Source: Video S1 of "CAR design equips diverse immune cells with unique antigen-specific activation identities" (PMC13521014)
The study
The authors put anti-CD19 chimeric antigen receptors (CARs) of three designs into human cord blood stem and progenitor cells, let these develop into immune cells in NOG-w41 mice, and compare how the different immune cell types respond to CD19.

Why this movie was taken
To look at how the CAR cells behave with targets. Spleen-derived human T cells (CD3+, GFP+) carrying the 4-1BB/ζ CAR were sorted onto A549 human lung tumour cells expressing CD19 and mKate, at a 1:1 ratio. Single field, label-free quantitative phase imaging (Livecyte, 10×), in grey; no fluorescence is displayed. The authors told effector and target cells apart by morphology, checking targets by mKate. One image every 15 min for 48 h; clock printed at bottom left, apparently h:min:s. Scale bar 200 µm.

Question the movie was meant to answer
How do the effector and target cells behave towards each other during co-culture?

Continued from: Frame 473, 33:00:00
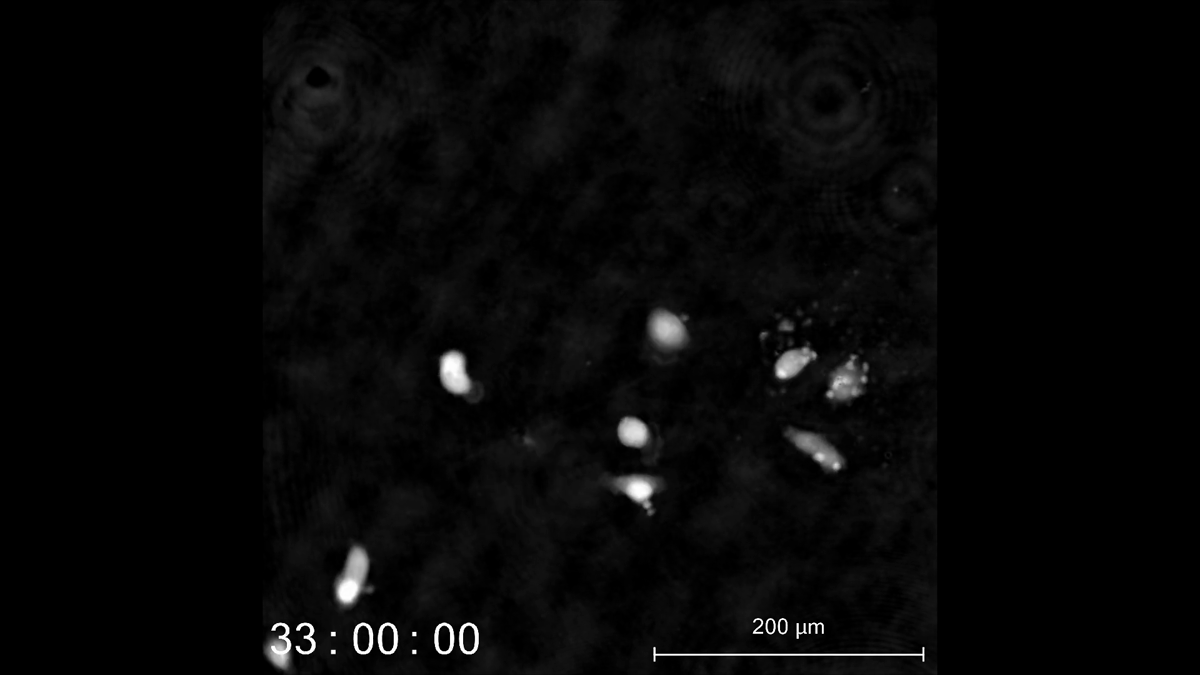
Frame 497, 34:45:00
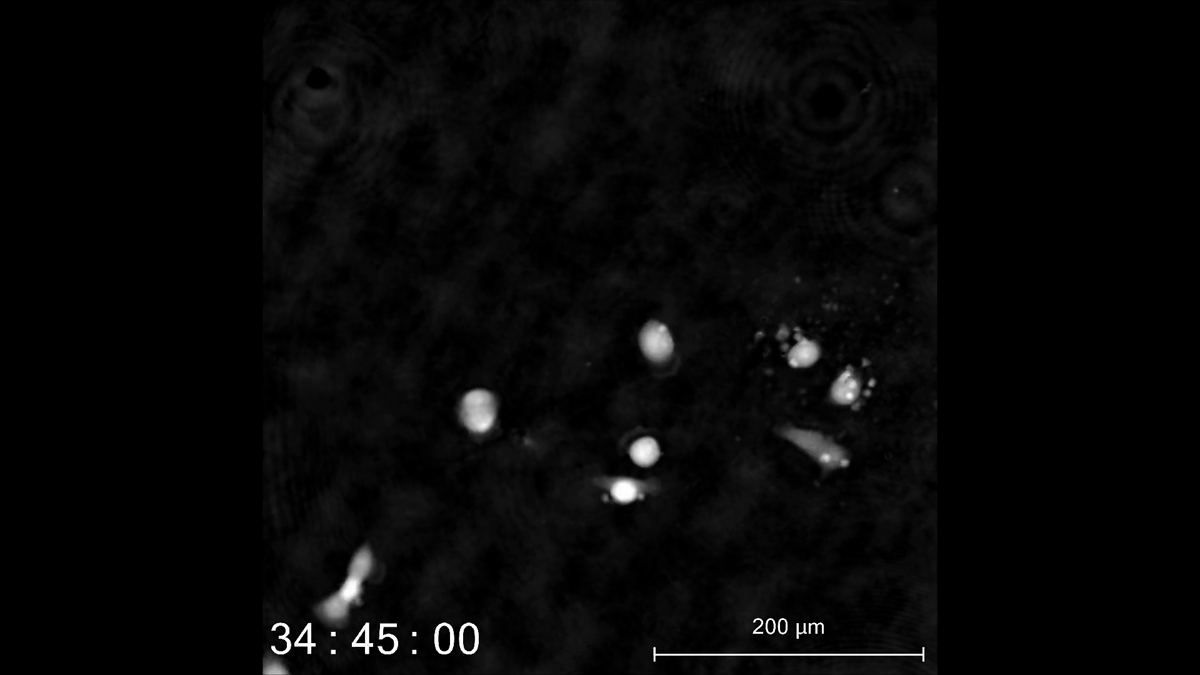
The tumour cells still behave as living, motile cells under T-cell contact, and none visibly lyses. The lower-centre cell pulls in its lamellae by 33:30, becoming compact and ragged, then sends them out both sides again by 34:45 with small cells still on its margin. Its dense neighbour, without obvious T cells, touches it, backs off and returns, led by a shifting thin lamella; rounding here therefore accompanies active actin-driven crawling rather than death.

The left body loses its notch by 34:00 and travels about 30 µm as a single unit, again favouring contraction. The lower-right spindle becomes one wedge with a broad head and tapering tail, small cells at the head. If this is the pair of daughters from the cleavage at 31:00, they are still joined and move as one body; the smooth outline cannot tell delayed abscission from failed cytokinesis.

At lower left, thin ends flank a dense middle over about 70 µm: one bipolar cell, or two overlapping.

Both clustered targets become more compact, with small bodies beside them. This could be early injury, but equally compact targets have respread before.

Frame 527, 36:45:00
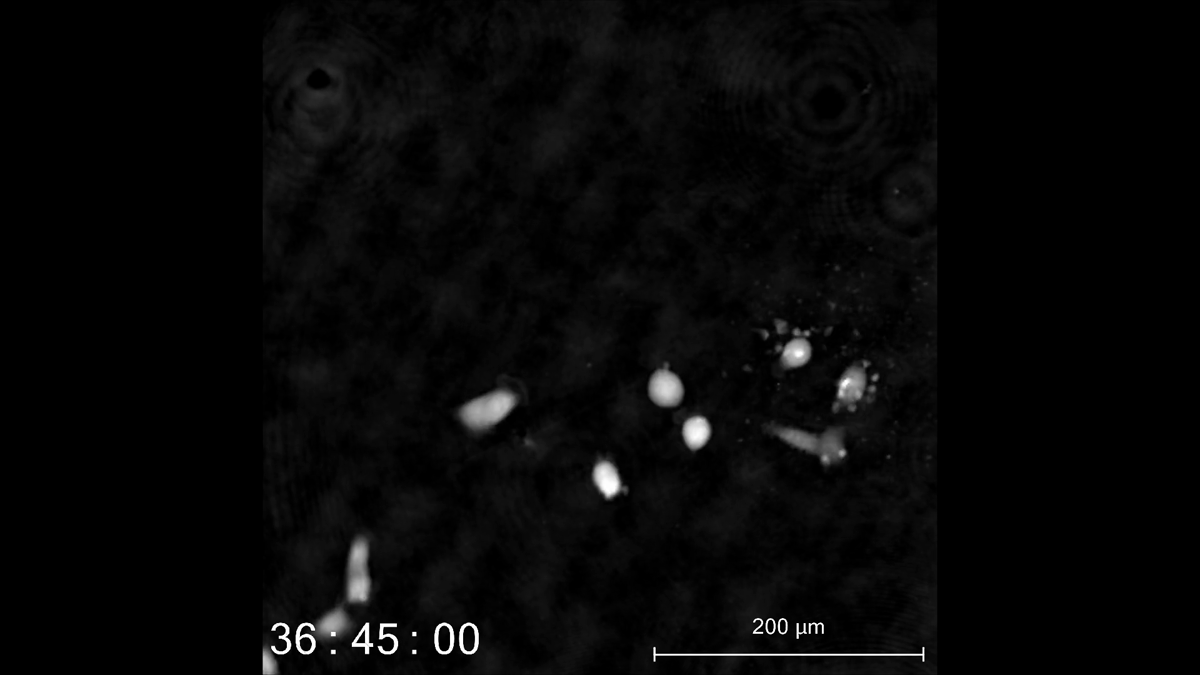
The tumour cells keep migrating with T cells attached, and none visibly lyses. The upper cell moves about 35 µm in repeated strokes: a thin lamella leads, the rear stretches into a tail by 35:15, snaps in by 35:45, stretches again at 36:00, and the cell is round by 36:45. A small body, probably a T cell, stays at the trailing end throughout. Such cycles suggest sticky rear adhesions released by actomyosin contraction. The last rounding could be one more stroke or entry into mitosis; neither needs a lethal hit.

The dense neighbour travels about 40 µm away from the lower-centre cell while its lamella swings around its edge, again showing that a compact shape accompanies live motility; it brushes the upper cell at about 36:30. The lower-centre cell still spreads and retracts with small bodies at its margin. The left body polarises behind a leading lamella without cleaving.

At lower left, the dense middle gives way to a narrow junction between two bodies, favouring two overlapping cells over one bipolar cell. Both clustered targets stay intact among their small bodies; the upper one lengthens briefly, then compacts.

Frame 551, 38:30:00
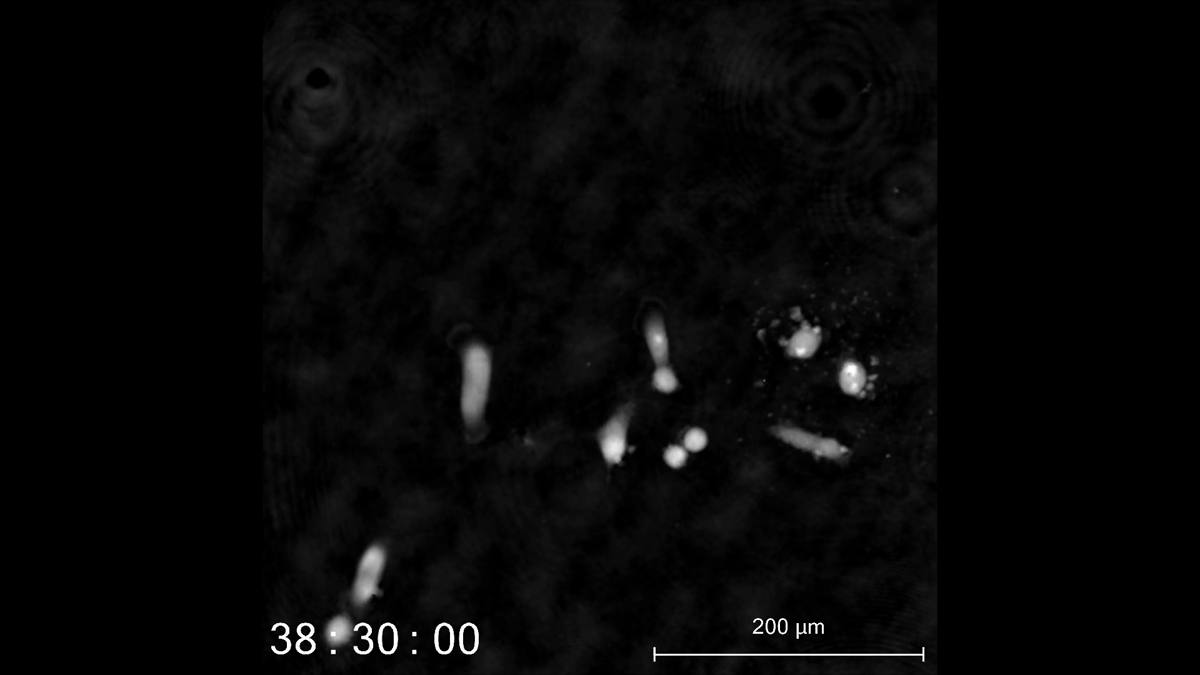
The tumour cells are proliferating despite the T cells: two divide within this interval, one of them while carrying a small cell. The upper cell stays spherical to 37:00, shows a central furrow at 37:15, and is two similar bodies by 37:30, as an actomyosin ring would produce after chromosome separation. The attached cell, probably a T cell, sat at one pole and now appears as a dense spot over the upper daughter, which respreads first behind a lamellipodium. A narrow neck still joins the pair, so abscission is unproven.

The dense neighbour, without obvious T cells, rounds by 37:45 and becomes two equal, touching bodies by 38:00, most likely daughters; respreading would confirm this.

The left body lengthens to about 65 µm with lamellae at both ends, without cleaving. The lower-centre cell again spreads with small bodies attached. In the cluster, the lower target compacts to a dense, smoother oval but stays intact, so injury and mitotic entry remain open.

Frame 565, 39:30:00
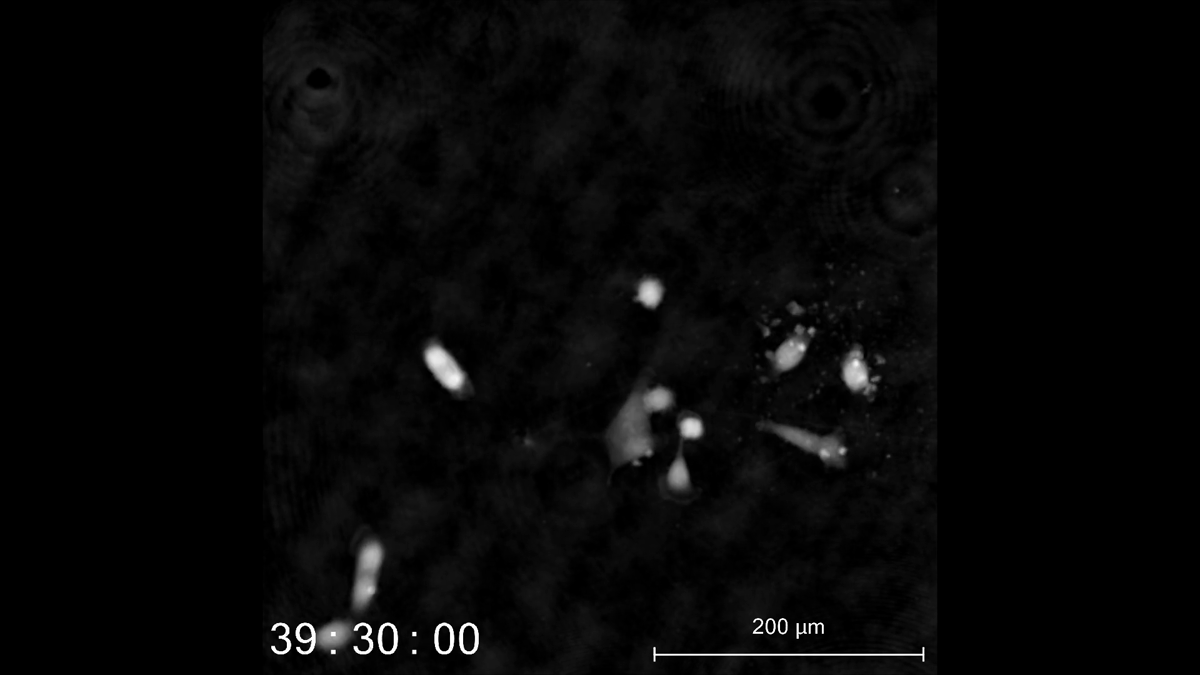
The tumour cells are completing divisions by crawling apart, with T cells still attached to one family. In the upper pair, the daughter carrying the small cell pulls away behind a fan-shaped lamellipodium, drawing the neck into a fine thread by 39:15. By 39:30 no thread is visible and the daughters lie about 80 µm apart, the upper one recoiled into a ball. Loss of tension when the bridge parted or the rear detached probably caused that sudden rounding, so it needs no T-cell hit. Traction was proposed to break such bridges in fibroblasts, but in HeLa cells bridge tension delays the regulated cut (PMC9730121), so mechanical rupture and ordinary abscission are both possible here; a thread too thin to resolve may also remain.

The two round bodies below, without obvious T cells, elongate from 39:00 and separate on a thin bridge, the lower one leading with a lamella, which supports the division I called.

The lower-centre cell spreads into a broad, thin wedge despite small bodies on its margin, arguing against injury. The left body contracts and turns without cleaving. Both clustered targets remain intact among their small bodies.

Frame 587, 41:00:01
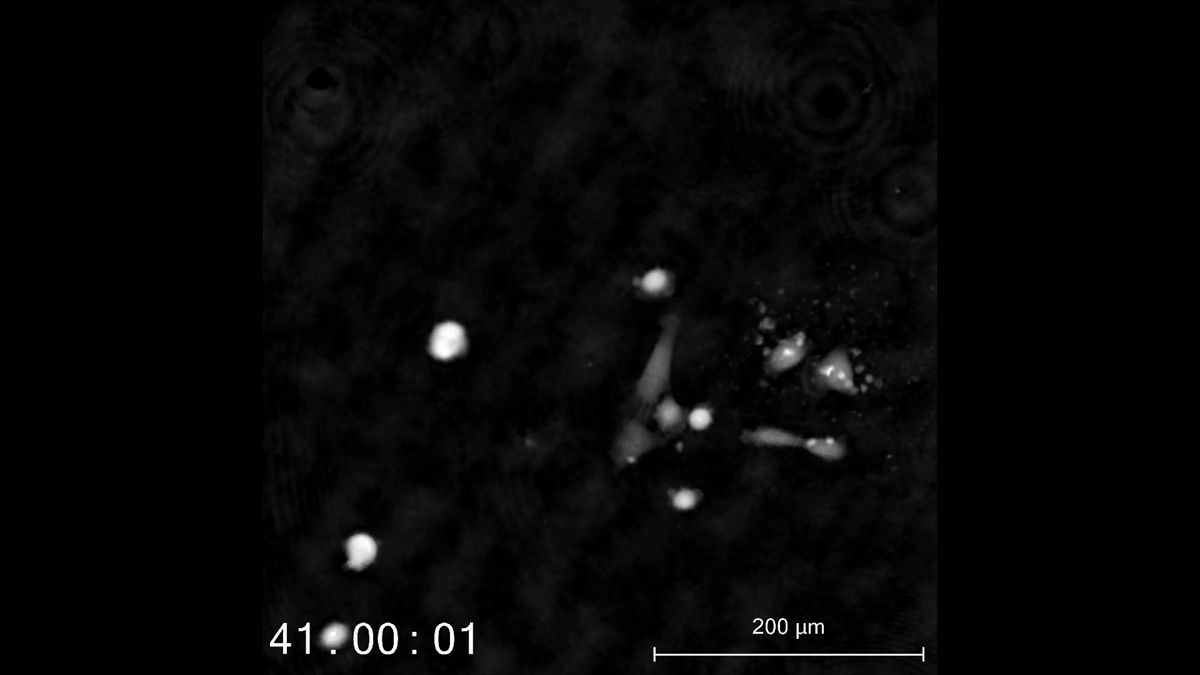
The tumour cells finish one separation and make progress on two others, with T cells still attached and no visible lysis. In the lower pair without obvious T cells, the bridge thins to a thread by 39:45. By 40:00 both daughters are round and apart, probably recoiling as tension is lost.

The lower-centre body, carrying T cells, lengthens and narrows until two thin lobes are joined only by fine strands at 41:00; the daughter next to it overlaps it, then re-emerges as a separate body. No mitotic rounding came before, so traction is most probably parting the two daughters that cleaved at 28:45 and merged at 30:15, a separation delayed by about 12 h. One small body stays on the lower lobe while another is left behind, so contact can be lost.

The lower-right spindle also narrows to a neck, with the small cells on one lobe, as the daughters from the cleavage at 31:00 would if they too had stayed joined. The left body shortens to a dense ball of about 29 µm: mitosis or another contraction. In the cluster, the lower target respreads behind a lamella despite bodies on it, arguing against injury.

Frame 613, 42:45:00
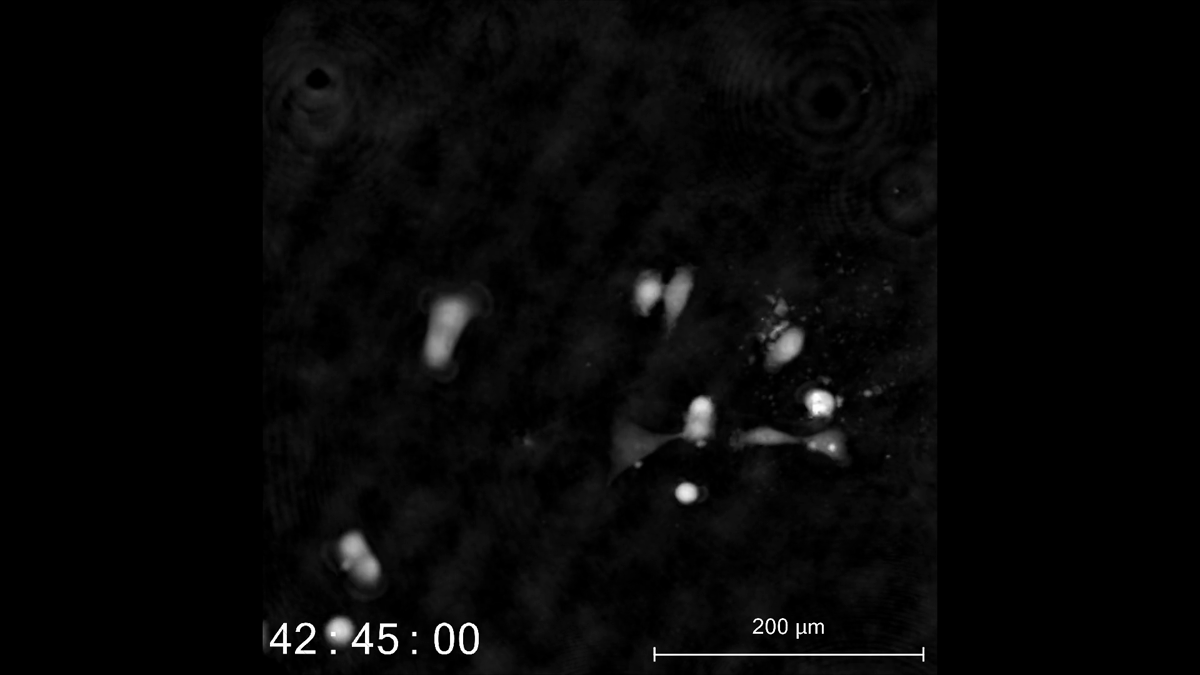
The tumour cells are separating and crawling while carrying small cells, still without visible lysis. In the lower-centre pair the upper lobe draws its last strand to a thread by 41:45 and is free by 42:00. It moves about 50 µm over the interval, shortening as it goes, to touch the T-cell-bearing upper daughter, while the other lobe spreads into a thin fan with its small body attached. Independent movement shows that these are two cells, which supports the division at 28:45 with a long-lasting bridge.

Below them two tumour cells from different divisions come together: the dim lower daughter of the upper pair and a dense, rounder daughter of the lower pair touch by 41:30 and overlap into one dense body by 42:30.

The lower-left body, dense and round until about 41:30, lengthens, then shows a waist and thin lamellae at both ends by 42:45. This fits cleavage, or two siblings from the division at 8:45 lying together again. The left body re-extends to about 58 µm behind a lamella, with no clear furrow, again favouring contraction.

In the cluster, the lower target rounds within half an hour, moves about 25 µm and leaves some small bodies trailing. Its dense, spotted, ragged form could be injury, mitosis or retraction. The upper target smooths as bodies gather along one side, so these contacts shift rather than stay fixed.

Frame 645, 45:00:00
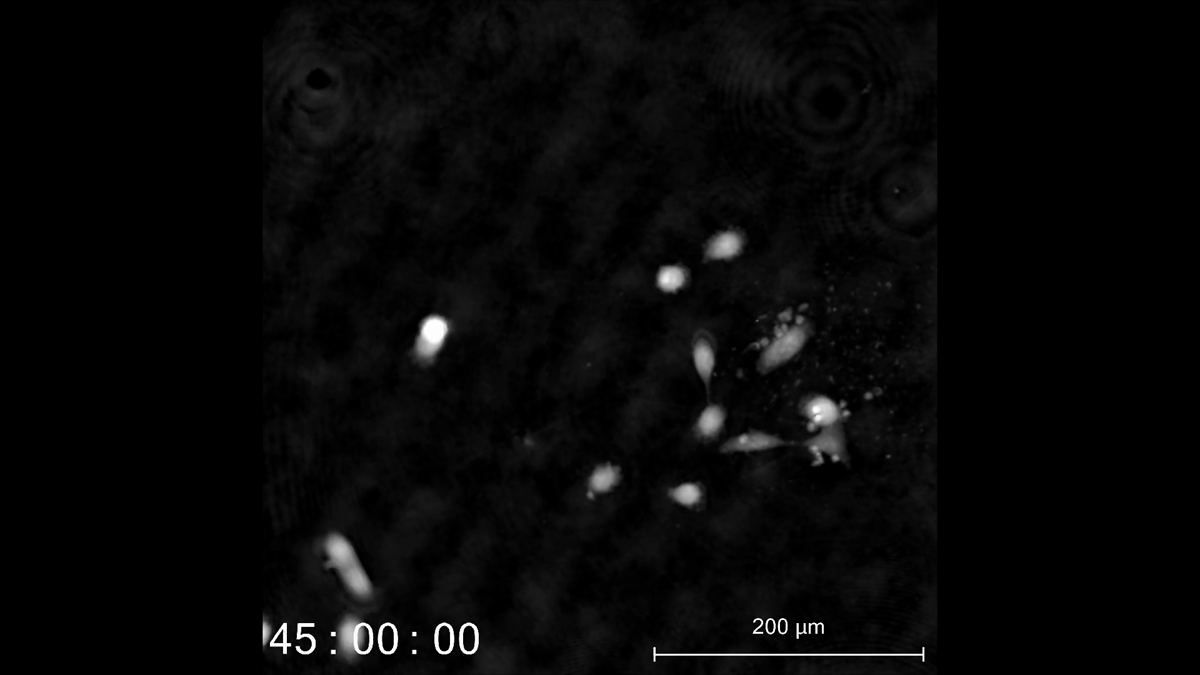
The tumour cells keep separating and crawling with small cells attached, and still none visibly lyses. The upper lobe from the lower-centre pair and the daughter it had touched part again: they line up end to end by 43:30, draw out a thread by 44:15 and lie about 45 µm apart by 45:00. Since they met by crawling, adhesion alone can make such threads, so a thin bridge by itself is weak evidence of division.

The two daughters that overlapped below them show the same thing. They reappear as separate bodies by 43:45 and are drawn apart on a thread by 45:00; they came from different divisions, so this is adhesion being pulled out, not another mitosis.

The thin fan releases its tail after 43:45, narrows and rounds within an hour, keeping its small body.

The lower-left waist disappears into one rod, so new cleavage is unsupported and overlapping siblings seem likelier. The left body condenses again by 43:45, undivided.

In the cluster, the upper target spreads and the lower stays dense but intact. Several small bodies now line the adjoining lower-right lobe, perhaps T cells passing between targets.

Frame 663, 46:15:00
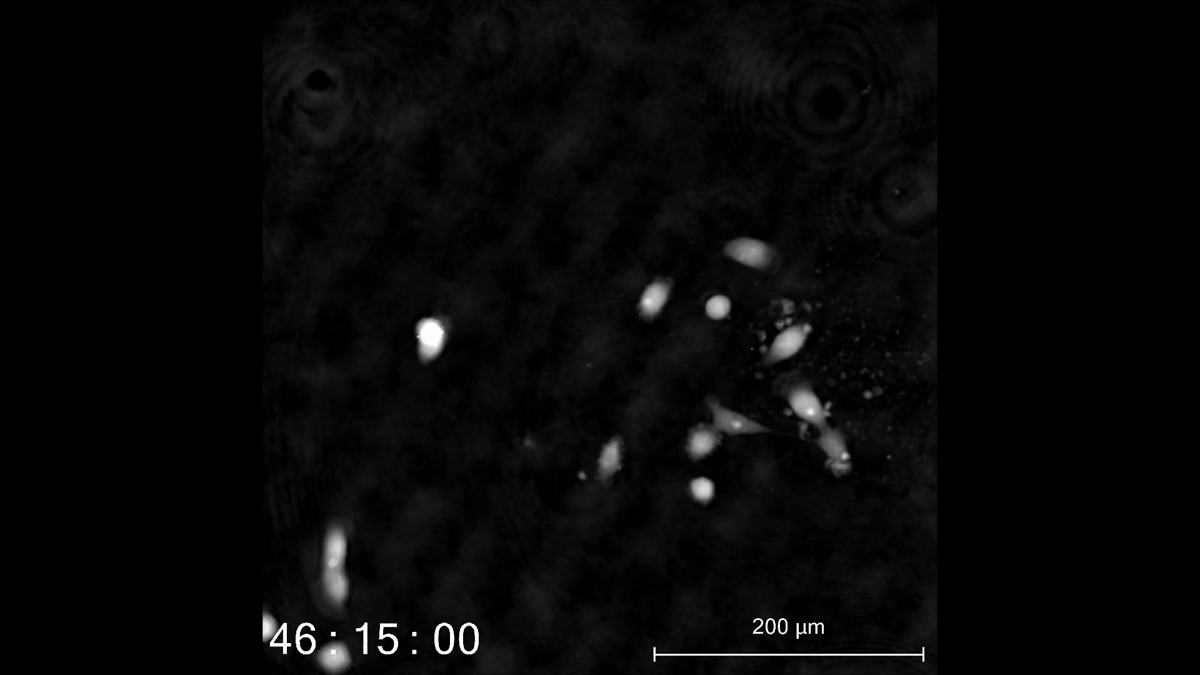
The tumour cells keep crawling and reshaping, while contact with the small cells is partly lost, and there is still no visible lysis. In the cell pair below the upper pair, the upper partner crawls behind a lamella, drawing its tether to a faint thread by 45:45. By 46:00 it has jumped forward into a compact ball with a short tail, as expected when the tether breaks or the rear lets go.

The T cells' dense lower target in the cluster, which I thought might be injured, lengthens and pushes a broad lamella away from its lower-right neighbour by 46:00. Working actin protrusion makes retraction likelier than lethal damage. That neighbour narrows, with small bodies gathered at its far end, while its strand to the adjoining lobe thins.

The lower-centre cell draws away from its small body, leaving it about 20 µm behind, so this contact ends without target death. The lower-left rod regains two lobes, keeping overlap or division open.

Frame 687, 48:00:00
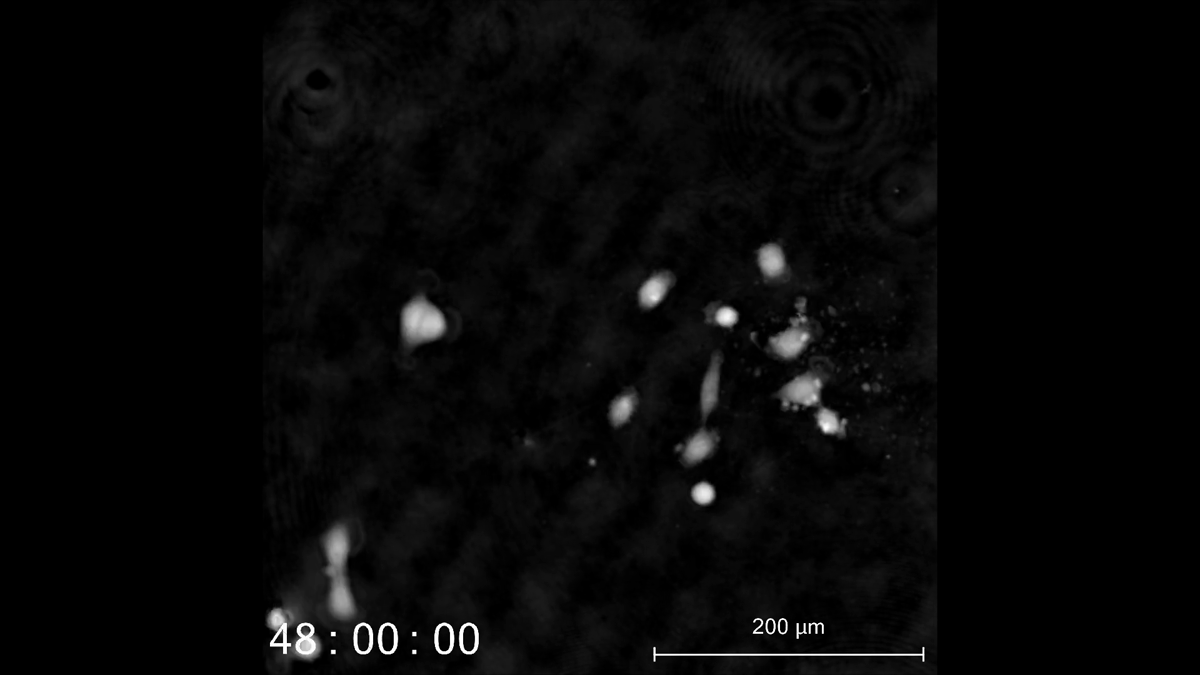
The cell tethered toward the cluster lets go by 46:45, which finally separates the two lobes of the lower-right spindle. It recoils onto its neighbour, then extends the other way as a spindle. Parting into independently moving cells supports the cleavage seen at 31:00, with separation delayed by about 15 h. In the cluster, the lower-right cell that keeps the small bodies contracts, stretches to a thread by 47:45 and recoils by 48:00, as elastic, contractile living cells do. The upper target rounds, then flattens again. The lower-centre cell crawls to about 45 µm from its former passenger, so that contact is truly lost.

The left body, with no obvious T cells attached, is a dense two-lobed bar from 46:30 to 47:15, looks single at 47:30, then spreads with a dark seam by 48:00. No spherical stage comes first, and it has looked two-lobed at intervals since it cleaved at 4 h, so two joined siblings or one binucleate cell explain it at least as well as a new division.

Over 48 h the small cells, probably T cells, gathered and often stayed, yet no target visibly lysed and tumour cells increased. CAR signalling, or delayed and sublethal injury, remains unseen; one field cannot measure killing.

